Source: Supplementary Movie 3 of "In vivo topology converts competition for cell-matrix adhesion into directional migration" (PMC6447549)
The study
The authors ask how migrating neural crest cells integrate two secreted signals present around them, Semaphorin 3A (Sema3A) and the chemokine Sdf1 (Cxcl12), using cultured cells and embryos of Xenopus laevis.

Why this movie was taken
It belongs to the explant dispersion assay. Neural crest explants were dissected from stage 18 embryos and cultured on Fibronectin. Sixteen panels, four columns by four rows. Columns, left to right: Fibronectin only (Controls), then Fibronectin plus Sema3A coated at 15, 30 and 60 ng/mL. Top two rows: no Sdf1, two examples per condition. Bottom two rows: same coatings plus Sdf1 in solution at 0.5 µg/mL, two examples each. Greyscale images without a fluorescent marker (apparently transmitted light), 10X objective, one picture every 3 min for 8 h. A text card overlies the dark opening frame. No clock or scale bar is visible in the frames supplied.

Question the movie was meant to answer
How do explants behave over 8 h on different amounts of Sema3A, with and without Sdf1?

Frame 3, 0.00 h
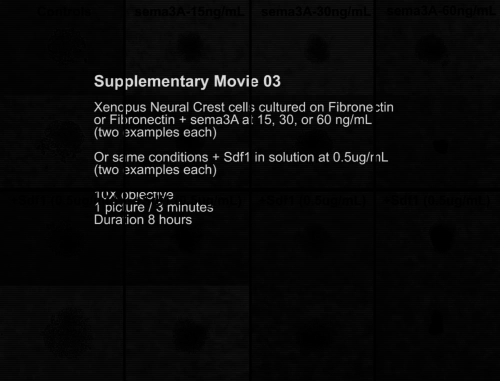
Each panel holds a cluster of Xenopus cephalic neural crest, a tissue that leaves the neural tube border and migrates collectively into the face and pharyngeal arches. Cut out at stage 18, around the onset of migration, it can do much of this in a dish. From other work, integrins grip Fibronectin, Rac1-driven protrusions spread the edge cells, and contact inhibition of locomotion turns colliding cells apart, so the cluster flattens and then scatters. Sema3A, acting through Neuropilin/Plexin receptors, generally restrains adhesion and protrusion, whereas Sdf1, through Cxcr4, supports them. Here Sema3A is fixed in the substrate while Sdf1 bathes the whole explant, so Sdf1 offers no imposed gradient. The assay therefore asks whether it can restore spreading and dispersion on an inhibitory surface, and up to what Sema3A dose.

At the start, the explants are still single clusters as far as the dark title frame allows. Those on Fibronectin alone already look broader and grainier, with loose margins, probably because their cells have begun to attach and spread. Several on Sema3A remain denser, and some at 60 ng/mL are small and compact, with or without Sdf1, which suggests poor attachment. Initial explant size may also differ, and no migration can be judged yet.

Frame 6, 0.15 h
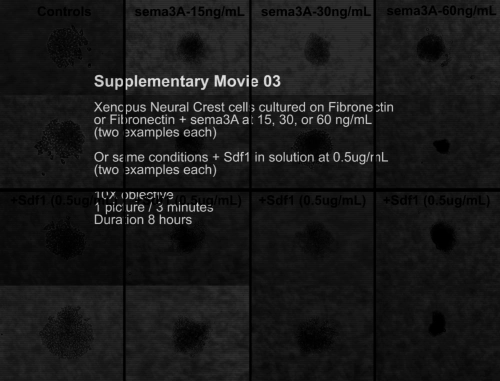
No explant measurably spreads or scatters in these 9 min; the picture is only fading in, but the state in which the clusters began is now readable. On Fibronectin alone, cells have already loosened at the rim, with individual cells visible and a few lying free, so attachment and early spreading probably began before filming. The controls with Sdf1 are similarly broad and grainy.

At 60 ng/mL Sema3A, all four clusters are dark and compact with mostly smooth outlines, with or without Sdf1. In transmitted light this suggests thick, piled-up tissue, as expected if cell-cell cohesion outweighs a weak grip on the substrate. The lower doses look intermediate and variable: at 30 ng/mL without Sdf1, one explant is small and smooth-edged while the other is broad, and both with Sdf1 have diffuse margins. That hints at a dose effect, but explant size and uneven panel brightness confound it, and any Sdf1 rescue remains untested.

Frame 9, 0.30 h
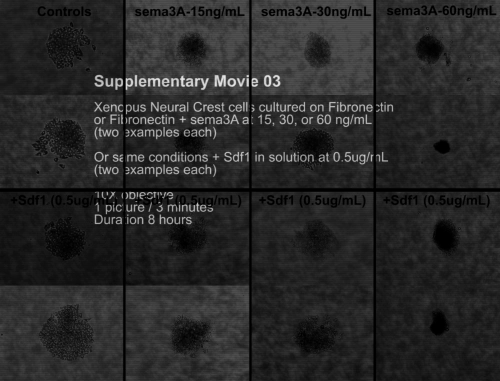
The controls are remodelling their edges, while none of the explants on Sema3A shows clear net spreading yet. On Fibronectin alone, the rim cells of the second explant reach slightly further out on their loosened side, and the loose cells beside the first explant shift position. Nine minutes fits small protrusive steps by single cells, probably Rac1-driven lamellipodia gripping through integrins, but is too short for dispersion. The control explants with Sdf1 stay broad and coherent, with only slight changes in outline.

At 60 ng/mL the clusters remain compact, with no sheet of flattened cells around them. Both with Sdf1 shift slightly as whole masses and change outline a little without widening. That would fit weakly anchored tissue rocking or contracting, though passive drift is possible. At 15 and 30 ng/mL the grainier margins mostly reflect the fading title, so neither a dose response in movement nor an Sdf1 rescue can be judged.

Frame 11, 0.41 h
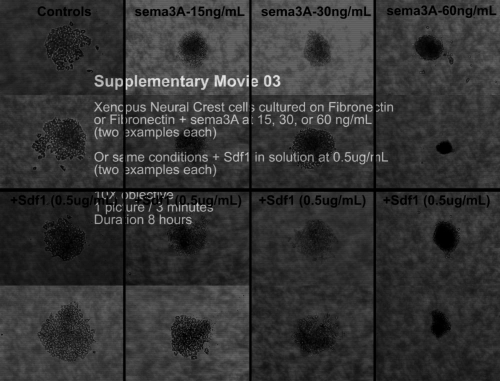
The control explants are still rearranging their edges rather than dispersing. On Fibronectin alone, groups of loosened cells now look more continuous with the main cluster in both explants, while a few single cells stay apart. Rim cells probably spread and re-established contact across the gaps. In other Xenopus neural crest work, C3a-mediated co-attraction draws stragglers back, but this movie cannot distinguish that from chance contact. With Sdf1, the second control's margin creeps out slightly, whereas the first barely changes.

At 60 ng/mL Sema3A, the clusters shift or change outline without widening into a sheet: without Sdf1, one becomes more oval and the small one moves sideways, again fitting weak anchorage. In the second 15 ng/mL explant with Sdf1, cells abruptly become distinct without the cluster enlarging, which probably reflects refocusing rather than a sudden response. An Sdf1 rescue is still not visible.

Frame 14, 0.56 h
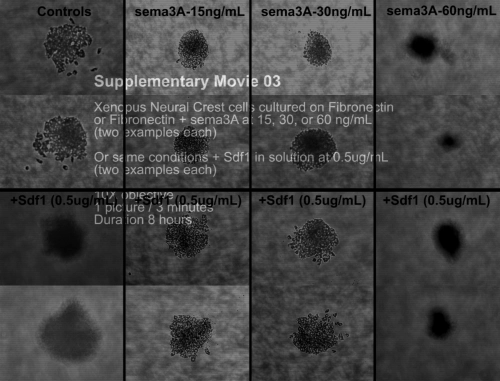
On Fibronectin alone, the neural crest has begun to loosen into individual cells. Gaps open inside the first explant and cells stand out around its rim, while one loose cell beside the second moves further outward. Cells are probably gripping through integrins and pulling away from their neighbours, with contact inhibition a likely contributor. This weakens the earlier idea that stragglers were being drawn back in.

Refocusing now resolves the cells at 15 and 30 ng/mL Sema3A, so the diffuse margins noted earlier there were largely blur and not evidence of spreading. At 30 ng/mL, explants without Sdf1 are rounded with few free cells, whereas both with Sdf1 have irregular rims and the second has several detached cells. That is a first hint that Sdf1 counteracts Sema3A, but those cells may have separated before they became visible. The controls with Sdf1 and all the 60 ng/mL clusters are now defocused, so their apparent changes in outline cannot be read as behaviour.

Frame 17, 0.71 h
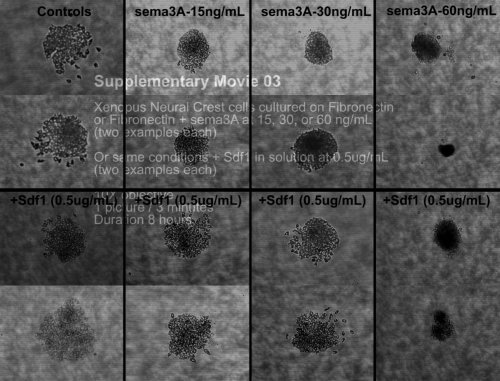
The control neural crest keeps dispersing from its rim. On Fibronectin alone, gaps widen along the lower edge of the first explant, and the stray cell beside the second moves further out, consistent with integrin-based traction and loosening contacts. With Sdf1, newly focused controls show loosened edge cells in the first and a broad, thin-looking second explant, but blur hid when this arose.

At 30 ng/mL Sema3A, the second explant with Sdf1 now has detached cells moving further from the cluster, while both without it stay rounded. This strengthens the hint that Sdf1 restores motility, probably by supporting protrusion and adhesion through Cxcr4, though two explants per condition are few.

At 60 ng/mL, refocusing confirms compact clusters without a spreading sheet. Those with Sdf1 have grainy fringes, but no outward migration is visible. Their position jumps coincide with refocusing, so my earlier inference of weak anchorage from cluster shifts was too strong.

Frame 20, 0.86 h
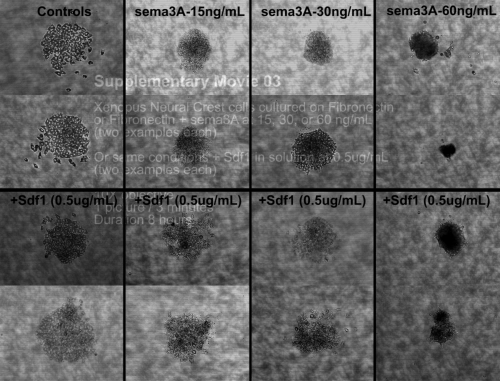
The control neural crest keeps releasing cells, but they do not all travel outward. On Fibronectin alone, separated cells below the first explant move further away, while the outermost cell beside the second turns back over several minutes as a neighbour moves out. Adhesion therefore lets these cells change direction as well as leave. The return could reflect co-attraction, so my dismissal of that idea at 0.56 h was too firm, but a random turn explains one cell equally well. With Sdf1, a few more cells stand loose at the first control's upper rim.

At 30 ng/mL Sema3A with Sdf1, the detached cells stay separate but gain little further ground before focus is lost, so the Sdf1 effect is no stronger than before. Without Sdf1, the second explant abruptly looks lighter and grainier without widening, probably refocusing more than flattening. The 15 ng/mL explants also blur, hiding any late spreading. All the 60 ng/mL clusters remain compact, with or without Sdf1.

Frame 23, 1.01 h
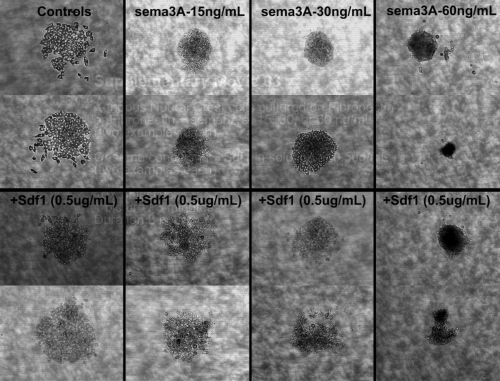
Neural crest on Fibronectin alone is now scattering as polarised single cells. Several cells at the first control's side separate and elongate, and the cell furthest below it leaves the view. A stray beside the second also becomes spindle-shaped as it moves outward, consistent with front-rear polarity and integrin-based traction.

At 30 ng/mL Sema3A, the second explant with Sdf1 opens a gap between its main mass and the cells above it, so loosening now reaches into the cluster. Both explants without Sdf1 stay rounded, the larger with an even smoother rim. This strengthens the case that Sdf1 restores dispersion, probably by supporting Cxcr4-dependent protrusion and adhesion, although its partner shows little change.

At 60 ng/mL with Sdf1, the second cluster's lower lobe gradually flares beneath a narrowing neck. That may be the first local spreading at this dose, but tissue rearrangement is equally possible, and no cells leave. Its partner stays compact. Without Sdf1, the larger cluster looks paler without clearly widening, so focus or slight thinning could explain it.

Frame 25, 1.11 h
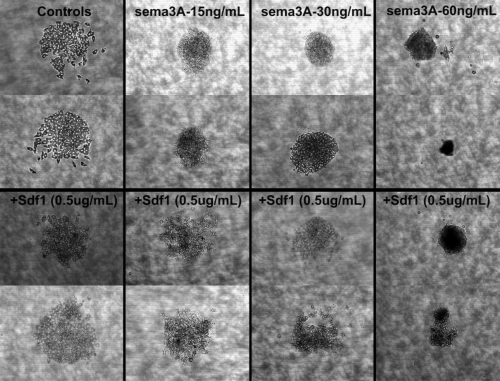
Neural crest on Fibronectin alone keeps scattering, but still not uniformly outward. Below the first explant, separated cells move slightly further out while the attached lobe draws into a point; at its side, the outermost cell shifts back slightly as others come away. Adhesive cells are probably exploring as well as escaping.

At 30 ng/mL Sema3A, the larger explant without Sdf1 becomes a slightly broader oval but releases no cells, so tissue reshaping need not mean dispersion. The second explant with Sdf1 keeps its internal gap and loose upper cells, so its loosening persists.

At 60 ng/mL without Sdf1, both clusters become more angular, and the larger widens slightly. Corners suggest tension between a few anchored points, so some adhesion probably survives this dose. With Sdf1, one oval cluster rounds up, while the other's lower lobe becomes blockier. The lobe loses its flare, but the cluster covers no less ground than at 1.01 h, so the possible local spreading noted then has not been undone. Rearrangement remains possible, and neither cluster releases cells.

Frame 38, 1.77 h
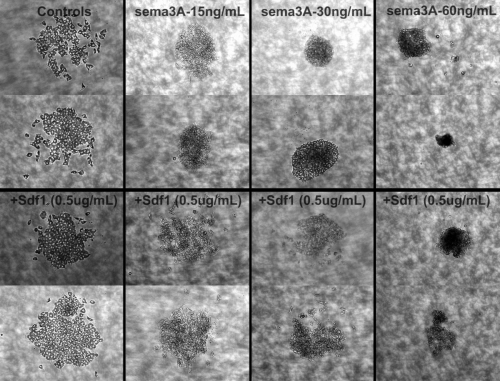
Neural crest on Fibronectin alone is now breaking up from within. Gaps extend deep into the first explant, leaving branching strands of cells, and groups and single cells separate around the second, so contact loss has passed from rim to interior. Traction and contact inhibition probably drive this together. The controls with Sdf1 are broad and thin with loose rim cells but stay more coherent, so Sdf1 in the bath does not visibly speed scattering here.

At 30 ng/mL Sema3A, the larger explant without Sdf1 lengthens into a smooth oval and the smaller one rounds up, suggesting cohesion outweighs grip. With Sdf1, the first explant becomes irregular and the second hollows into a U as its gap enlarges, so both now support partial rescue.

At 60 ng/mL without Sdf1, both clusters drift without spreading, the smallest by about half its own diameter and the larger by about a third of its own. A particle beside the larger one stays fixed, so this is real movement and revives my weak-anchorage idea, although collective crawling fits as well. With Sdf1, one cluster becomes lobed. The other's lower mass lengthens and pales beneath a thickening neck, probably an early sign of spreading, although neither disperses.

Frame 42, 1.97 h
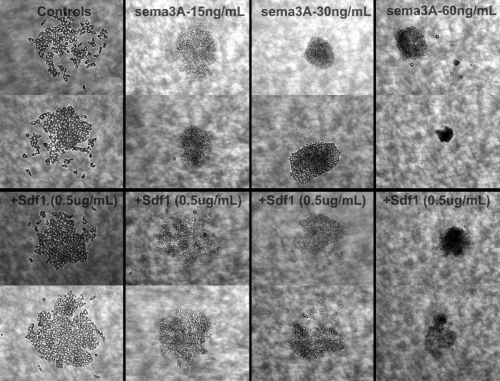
Neural crest at 30 ng/mL Sema3A without Sdf1 now shows some grip. The larger explant gradually trades its smooth oval for an angular outline, with a lobe at its lower left and a bumpier rim, and the smaller one also loses its roundness. Rim cells are probably pulling on scattered anchor points, so "cohesion outweighs grip" at 1.77 h was too simple; still, no cells leave.

With Sdf1 at 15 ng/mL, the first explant breaks into looser groups separated by gaps, while both without it stay coherent. At 30 ng/mL, the second keeps its deep notch with loose cells above. Sdf1 therefore seems to favour loss of cohesion as well as spreading, although blur limits this.

On Fibronectin alone, fragmentation continues as a cleft opens beneath the second explant's main mass. At 60 ng/mL with Sdf1, one cluster loses its lobes and the other's upper part rounds up above a paler, possibly thinner base; neither scatters.

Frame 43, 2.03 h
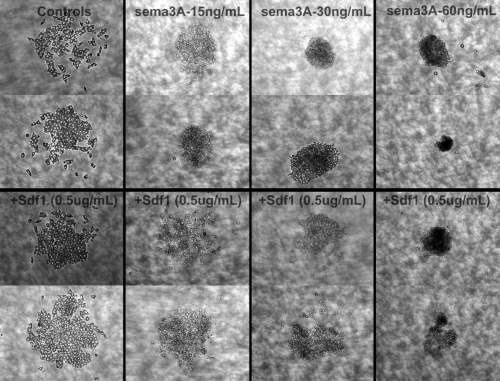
The 60 ng/mL Sema3A clusters change shape without spreading in these 3 min. The smallest, without Sdf1, partly fills its notch and rounds up, probably through cohesion and contractile tension pulling its surface in; its larger partner becomes more oval but sheds no clear cells. Both, and the first cluster with Sdf1, also jump to new positions, but nearby particles jump by the same amount in the same step, so the field was moved and the cells were not. That single step does not weaken the gradual drift described at 1.77 h, when a particle beside the larger cluster stayed fixed.

At 30 ng/mL without Sdf1, the larger explant's angular right end smooths again, so the pulling I inferred at 1.97 h was probably weak or brief. With Sdf1, the first explant's right rim becomes more ragged and the second keeps its notch and loose cells, consistent with partial rescue, though blur limits this.

On Fibronectin alone, cells make only small steps around already fragmented explants. The controls with Sdf1 remain more coherent.

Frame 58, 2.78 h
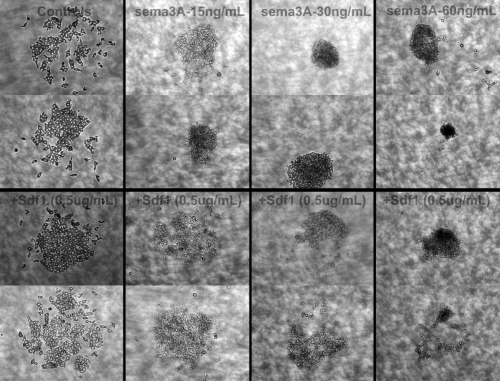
Sdf1 now clearly loosens neural crest even on 60 ng/mL Sema3A. The second cluster's lower mass, already paling at 1.77 h, progressively thins and opens into a ragged network of strands and small cell groups, while its upper lobe stays compact; the first spreads a paler, irregular fringe from beneath its dense core. Cxcr4 signalling is probably restoring enough protrusion and adhesion for cells to pull apart, so there is a rescue at this dose, though it is partial.

Without Sdf1, the larger cluster becomes a paler oval, perhaps thinning, and the smallest stays dense but probably leaves one or two single cells beside it. Both move while nearby free particles stay put, so, unlike the jump at 2.03 h, these shifts are real and fit weak anchorage or collective crawling. At 30 ng/mL, the larger explant likewise slides and rounds without scattering.

With Sdf1 at 30 ng/mL, the first explant becomes a crescent above scattered loose cells. On Fibronectin with Sdf1, the second control fragments into islands while its partner stays coherent, so Sdf1 delays dispersion at most.

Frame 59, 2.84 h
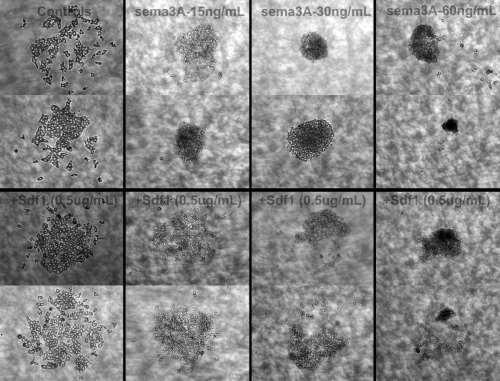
Neural crest on 60 ng/mL Sema3A with Sdf1 is coming apart further. The second cluster's thin neck breaks, leaving a compact upper lobe cut off from the ragged cell network below, while its partner keeps its pale fringe. Cells below the neck have probably gained enough grip to pull against junctions still holding the dense lobe together, which supports partial rescue. At 30 ng/mL with Sdf1, the loose cells above the second explant's notch also sit further apart.

Without Sdf1, the larger 30 ng/mL explant jumps by over half its width in 3 min and its partner jumps too. That is far too fast for crawling, so the field was moved. The slide before this step was gradual and passed fixed specks, so it still counts as movement of the tissue. The smaller explant there rounds up, consistent with cohesion. At 15 ng/mL, the first explant's lower margin looks like a broader, paler sheet, suggesting that low Sema3A permits some spreading, though focus contributes. The controls change little.

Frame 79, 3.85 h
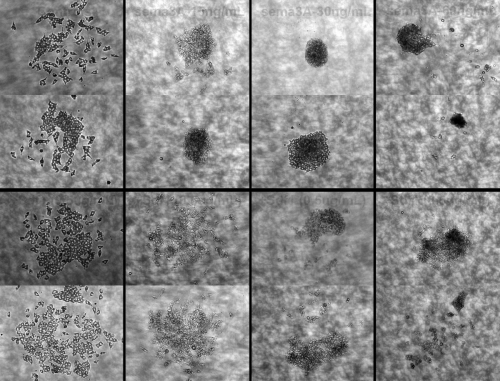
Sdf1 keeps loosening neural crest on 60 ng/mL Sema3A. The first cluster stretches into two lobes joined by a paler bridge, while the second's compact upper piece moves away from the cell network below, which breaks into separate groups. Cells probably now grip well enough to pull opposite parts of the tissue apart, though compact pieces remain.

Without Sdf1 at the same dose, single cells now leave the smallest cluster. Two come off its lower edge near 3.1 h and move away, and by 3.85 h five or six lie apart from it, so some cells can detach and move on this coating without Sdf1. The larger cluster gradually shifts and rounds up with a tapering tail while nearby particles stay put, so some traction survives there without scattering.

At 30 ng/mL without Sdf1, both explants stay cohesive. The larger turns squarer at an unchanged size, consistent with tension between anchored edges; the smaller covers about 14% less area and darkens, probably by compacting into a thicker ball. At 15 ng/mL, the first explant's pale lower margin breaks into a few detached groups and the main mass narrows, so the spreading sheet I suggested at 2.84 h was not stable.

On Fibronectin alone, fragmentation deepens. The controls with Sdf1 now split too, with clefts in the first and a widening central gap in the second, strengthening the view that Sdf1 at most delays their dispersion.

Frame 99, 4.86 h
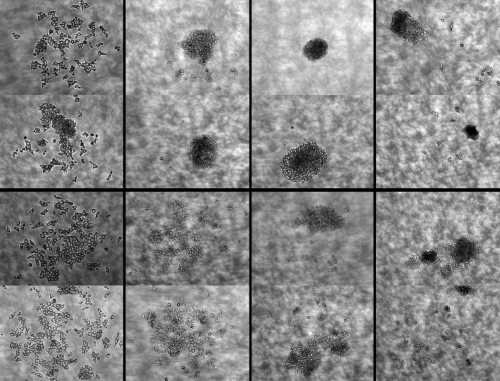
Neural crest on 60 ng/mL Sema3A with Sdf1 continues to split, but the pieces stay cohesive. The first cluster's bridge thins, a hole opens in it, and an arc of loose cells remains below; meanwhile the smaller lobe condenses into a dense ball. Traction probably ruptures the bridge while adhesion and contractility round up each piece, so in this cluster rescue means fragmentation more than full single-cell scattering.

At 30 ng/mL with Sdf1, the first crescent fills its hollow while its partner narrows the link between two masses, so cohesion and separation still compete. Even on Fibronectin alone, the second explant's arch closes into a denser mass and many scattered cells now sit in small groups, suggesting contacts re-form.

Without Sdf1, the larger 60 ng/mL cluster advances with a paler trailing tail past stationary particles, strengthening the case for residual traction. About eight single cells now lie around the smallest cluster and keep moving, so weak traction there serves single cells too. The larger 30 ng/mL explant also shifts and becomes oval, so the square shape I linked to anchored edges at 3.85 h was transient.

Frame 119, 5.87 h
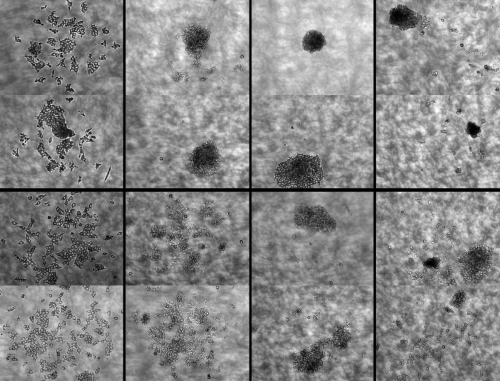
Neural crest on 60 ng/mL Sema3A with Sdf1 completes one split and begins to thin. The first cluster's bridge is gone: its larger lobe moves away, broadening into paler, grainier tissue, and leaves scattered cells beside the small, still compact lobe. The second cluster's upper piece turns back toward the network below and lightens, probably flattening as grip improves. Some pieces therefore go beyond the cohesive fragmentation I stressed at 4.86 h.

Without Sdf1, most explants travel rather than scatter. Both at 30 ng/mL shift gradually, the larger past a stationary particle, which supports crawling. At 60 ng/mL, the larger cluster rounds up and leaves a few tail cells behind, and more single cells surround the smallest. Residual traction probably moves each cohesive mass and frees some cells at its edge, but does not break the mass apart.

At 30 ng/mL with Sdf1, the first explant smooths into a wedge, while its partner's two masses condense across a thin link, so rescue remains partial. On Fibronectin alone, cells regroup into denser islands; with Sdf1, the first control's main mass loosens further, so its delay has largely disappeared.

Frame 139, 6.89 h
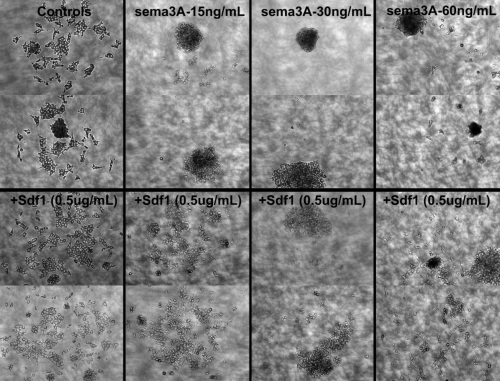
Neural crest on 60 ng/mL Sema3A with Sdf1 now moves beyond splitting. The second cluster's upper piece loses its compact outline, becomes lobed, then opens into a ragged chain of cells. Sdf1-Cxcr4 signalling has probably improved grip enough for cells to flatten and part, so the thinning noted at 5.87 h did precede dispersal. Rescue remains uneven: the first cluster's larger lobe keeps travelling out of view with a grainy rim, while its small lobe stays dense.

At 30 ng/mL with Sdf1, the first explant becomes paler and ragged-edged, and the second's upper mass loosens into a band above a still dense lobe.

Without Sdf1, each main mass still holds together. At 15 ng/mL, the first explant draws in its tail and rounds up, leaving stragglers; at 60 ng/mL, the larger cluster turns back toward its tail past stationary particles, so its crawling lacks a fixed direction, and about ten single cells remain spread around the smallest. The larger 30 ng/mL explant gets a bumpier rim but releases no clear cells.

On Fibronectin alone, the second explant's mass separates into thin islands around a dense knot, so the regrouping was only partial.

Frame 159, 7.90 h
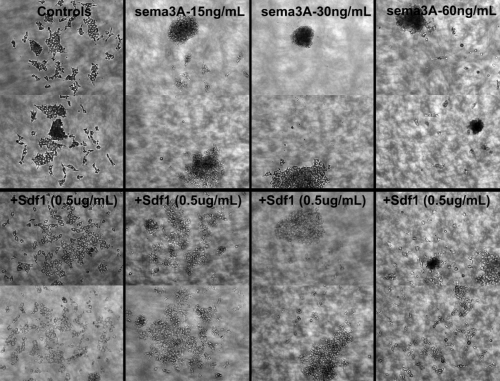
Sema3A-coated neural crest without Sdf1 now loosens at some rims that had held. At 30 ng/mL, the larger explant, partly out of view, pushes out one small group of cells, then others, until its edge is knobbly with cells barely attached. Residual traction can therefore slowly part rim cells even in an explant that mostly crawled as a whole. The second 15 ng/mL explant similarly extends a lobe and looser fringe around a dense core, and the larger 60 ng/mL cluster shows a few cells at its trailing side. The smaller 30 ng/mL explant stays a compact ball. The smallest 60 ng/mL cluster also stays dense, yet about a dozen single cells now lie around it, so small size alone does not prevent release.

With Sdf1, loosening goes further. At 30 ng/mL, the second explant's dense lobe pales and merges into a grainy band, probably flattening, although its partner remains one coherent wedge. At 60 ng/mL, the ragged chain separates into small groups, but one dense lobe persists. By the end, Sdf1 has probably shifted the grip–cohesion balance toward dispersion, incompletely and variably. Both controls with Sdf1 are now widely scattered, apart from a dense clump at the edge of the second, while dense islands persist on Fibronectin alone.

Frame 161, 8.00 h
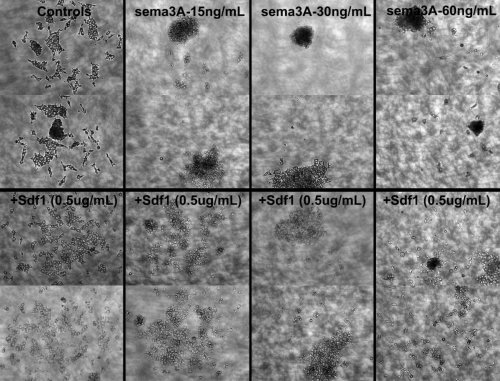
Neural crest has kept its end-of-assay pattern over these 6 min, with cells still active but no explant changing category. On Fibronectin alone, the second explant's dense island narrows slightly at its base and small groups shift around it, so residual cohesion coexists with ongoing traction.

At 60 ng/mL Sema3A without Sdf1, the smallest cluster changes progressively from round to angular, ending with a blunt point, but hardly travels, while the dozen or so single cells around it keep shifting and changing shape. A few anchored cells probably pull on the cluster, although internal contraction could also reshape it. At 30 ng/mL, the larger explant's knobbly rim persists, with a small group standing out further, so its late loosening was not momentary.

With Sdf1 at 60 ng/mL, loose cells remain separated while the small lobe stays dense. Sdf1 therefore counteracts Sema3A incompletely, probably by favouring grip over cohesion. Many of these cells look rounder than the spindle-shaped controls, so separation alone does not prove that normal spreading has returned.

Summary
Neural crest dispersion depends on a balance between cells' grip on the substrate and their adhesion to one another. On Fibronectin alone, rim cells loosened by 0.56 h, gaps reached the interior by 1.77 h, and mostly spindle-shaped cells and small islands remained at 8 h. Integrin-based traction and contact inhibition probably drove this, although neither was measured. On Sema3A without Sdf1, each explant's main mass stayed cohesive; the smaller 30 ng/mL one lost nearly half its area by compacting. Several crawled as whole masses, one at 15 ng/mL left groups behind from about 3 h, and some rims loosened only after 7 h. At 60 ng/mL, the smallest cluster released about a dozen moving single cells from about 2.8 h on. Traction was therefore weakened, not abolished.

With Sdf1 in the bath, the first explant on 15 ng/mL Sema3A was breaking into loose groups by 1.97 h. At 60 ng/mL, one cluster's lower part was already paling at 1.77 h, fragmentation was clear by 2.78 h and much of the tissue had separated by 8 h, although a dense lobe persisted. Cxcr4 signalling probably restores protrusion and adhesion enough for cells to part. The Sdf1 controls initially stayed more coherent, then scattered widely.

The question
The movie answers partly. Sema3A suppressed dispersion in all six explants without Sdf1: at 3.85 h controls are fragmented while these are mainly intact, and at 8.00 h the contrast persists. In other Xenopus work, too, explants on 60 ng/mL Sema3A failed to disperse and their cells slowed down (PMC8714065). A graded dose response is not clear here, because explant size varies. In Supplementary Movie 2, however, one 15 ng/mL explant breaks up fully by 4 h and the other partly, while those at 30 and 60 ng/mL stay largely cohesive, so 15 ng/mL is probably near threshold. The rescue is therefore best judged at 60 ng/mL, where main masses break apart only with Sdf1 (compare rows at 3.85 and 8.00 h). It is less consistent at 30 ng/mL, where one explant ended as a wedge. With two explants per condition and shifting focus and field, its size is not established. On mechanism, Supplementary Movie 8 helps: the single cell on Sema3A covers about half the control area with few protrusions, and the one on Sema3A with Sdf1 regains area and protrusions, but that is one cell each.

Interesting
First, Sema3A without Sdf1 did not immobilise cells. Whole masses at 30 and 60 ng/mL moved past stationary particles, and the smallest 60 ng/mL cluster shed moving single cells while larger ones shed few (the movement is fairly sure). Residual traction may suffice to crawl but not to break a large mass. Traction-force microscopy on size-matched explants would test this.

Second, cells on Fibronectin alone regrouped into dense islands from about 4.86 h, whereas the Sdf1 controls ended more finely scattered, apart from an edge clump, with many cells looking rounder. Dense clumps also form on Fibronectin in Supplementary Movie 2. Sdf1 may limit contact re-formation or alter spreading, though defocus affects apparent shape (low to moderate). Co-attraction through C3a holds such cells together in other work (PMC3272547). Sharply focused tracking with membrane and N-cadherin reporters, with and without Cxcr4 or C3a-receptor inhibition, could separate these.

Third, rescue was uneven within explants: at 60 ng/mL, thin-looking parts dispersed while a dense lobe persisted. Thickness may limit substrate contact or Sdf1 access, or the lobe may contain different cells (the pattern is fairly sure, its cause is not). Size-matched explants, confocal thickness measurements and lineage or Cxcr4 staining would distinguish these.

